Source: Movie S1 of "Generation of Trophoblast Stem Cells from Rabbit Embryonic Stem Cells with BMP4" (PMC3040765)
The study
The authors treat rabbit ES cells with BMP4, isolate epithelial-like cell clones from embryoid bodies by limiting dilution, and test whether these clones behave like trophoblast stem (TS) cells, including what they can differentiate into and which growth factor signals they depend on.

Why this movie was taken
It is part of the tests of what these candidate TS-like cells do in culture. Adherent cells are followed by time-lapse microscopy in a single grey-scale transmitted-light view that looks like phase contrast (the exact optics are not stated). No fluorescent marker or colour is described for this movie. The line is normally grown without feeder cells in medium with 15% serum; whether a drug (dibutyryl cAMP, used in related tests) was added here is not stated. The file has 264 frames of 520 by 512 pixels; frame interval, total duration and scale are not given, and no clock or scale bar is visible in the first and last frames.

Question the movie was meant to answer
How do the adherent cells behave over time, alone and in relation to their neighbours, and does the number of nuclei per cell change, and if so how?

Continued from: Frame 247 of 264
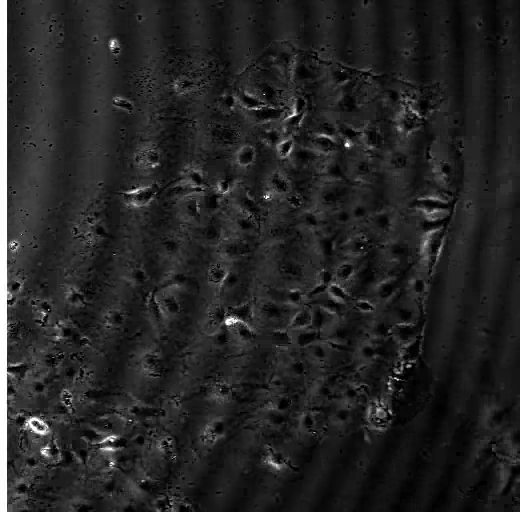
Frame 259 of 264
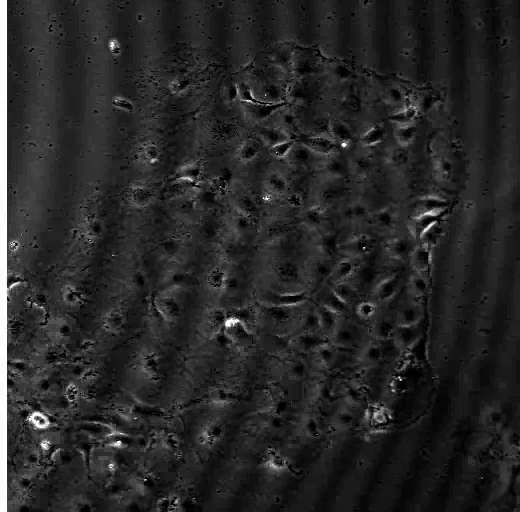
The taut marginal strip beside the crowded half is a dividing cell. It narrows in the middle by frames 252–253 and at 255 is two bodies: the upper one shortens toward the higher attachment, while the lower one stays by the border and flattens around its own nucleus by 258–259. The edge steps inward where the mother cell's broad margin used to be, so the retraction comes with mitosis as well as tension.

Other mitoses finish. The thick oval at the upper margin gives two bodies at 249–252, and the contracted cell above the sharp-cornered group opens into separate dark bodies from about 249; daughters beside the refractile sphere drift apart. One cell nearby shortens from a spindle to an oval and then a small, bright-rimmed sphere at 259, a plausible mitotic entry with no furrow yet. Above the granular body, a cell narrows into a strip from about 255. Near the left margin, the narrow cell flattens by 252–255 around one nucleus, so that one was reversible contraction.

Above the dark spindle, the two nuclei have drawn into a single granular cluster and are now hard to resolve, in a flat cell with no visible internal border. This remains the strongest binucleate candidate. The neighbouring colony's refractile cell stays undivided. No fusion of separate cells is evident.

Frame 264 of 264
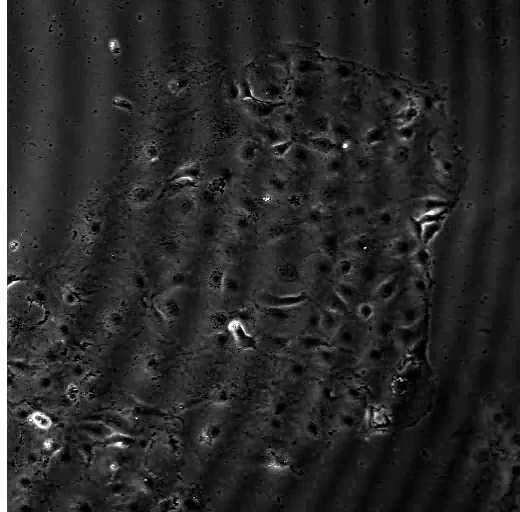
The colony ends the movie with cells still entering and leaving mitosis, but no division completes in this last step. Only two recorded images cover frames 259–264, each repeated, so the change between 261 and 262 is one normal sampling step.

At the edge beside the crowded half, the upper daughter lies among sharp-cornered, bright-edged neighbours, while the lower one keeps its own nucleus by a border that now slants. The daughters are readhering while actomyosin probably still pulls between new anchor points. Above the granular body, a cell remains a long, narrow strip with bright edges; other cells passed through this shape as they divided, but it has not split. The small bright-rimmed sphere keeps one dark centre, so mitosis there remains unproven. Beside the granular body itself, another cell thickens, and the crescent near the upper margin keeps its long, bright edges.

Above the dark spindle, the two nuclei can no longer be separated within their shared granular patch. The neighbouring colony's refractile cell still holds two dark spots that have been there for many images without moving apart, which argues against late division and suits vacuoles, two nuclei or a dying cell.

Most divisions followed here gave separate neighbours; two flat cells instead kept their two nuclei together. No fusion of separate cells was seen.

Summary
Epithelial-like cells grow here as a cohesive sheet that spreads and divides throughout the movie. The colony's outline roughly doubles in area by frame 222, and visible nuclei rise from about 60–70 to about 80–100, so spreading and proliferation both contribute. One early cell rounds into a sphere and splits (25–39), as does one late cell (199–208). Most others divide while tethered: the nucleus loses its outline, the flat cell pulls into a bright strip or star, and one to four recorded images later two nuclei stand in its place (46–54, 76–81, 93–105, 132–137, 151–162, 175–186, 193–213, 218–225, 247–255). More than twenty divisions can be followed. Bright, pointed shapes therefore mostly mark mitosis under tension, though some cells contract and relax without dividing (234–255).

The margin beside the crowded half is pulled in twice by edge cells that divide (193–213, 247–259), while the opposite side spreads until thin cytoplasm largely fills the gap to the neighbouring colony. Each recorded image is shown for three frames, which makes changes look like jumps.

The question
The cells behave as joined neighbours: they spread, pull on each other and divide without leaving the sheet. The main solitary cell keeps the same place and orientation from frame 9 to 264, so it may be non-viable and says little about cells alone.

Nuclear number usually stays at one per cell, because daughters' nuclei move apart after division. Two flat cells are exceptions. In one, a single nucleus becomes two at about 96–102; they close up and touch by 108–114. In the other, a large nucleus divides at 183–195, a bright spot lies between the products until about 219, and then the nuclei approach, share one granular halo by 240–247 and cannot be resolved at 264. The likeliest reading is that one cell gained a second nucleus because cytokinesis failed or regressed. Membranes are not visible, so overlapping sister cells are not excluded. I saw no convincing fusion of separate cells.

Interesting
1. The two exceptional mitoses happened in broad cells that stayed unusually flat. Late furrow regression makes binucleate hepatocytes (PMC11090133), and strong spreading or attachment might hinder abscission here. I am confident of the nuclear behaviour, moderately of shared cytoplasm. Membrane and nuclear labels, with a midbody marker, would test it; a mixed two-colour culture would reveal any fusion.

2. Cells often divide as strips or stars rather than spheres. Strong end attachments or retraction fibres (PMC9106588) may restrain rounding. The shapes and paired nuclei are clear; the cause is not. Traction measurement, adhesion labelling and softer substrate would test this.

3. The droplet-filled edge cell appears to persist to 264, with a veil spreading beyond it after 215. Its droplets may be lipid stores or fluid vacuoles rather than signs of death. My confidence is moderate for survival and low for content. Neutral-lipid dye, lysosomal dye and a viability marker would separate these.

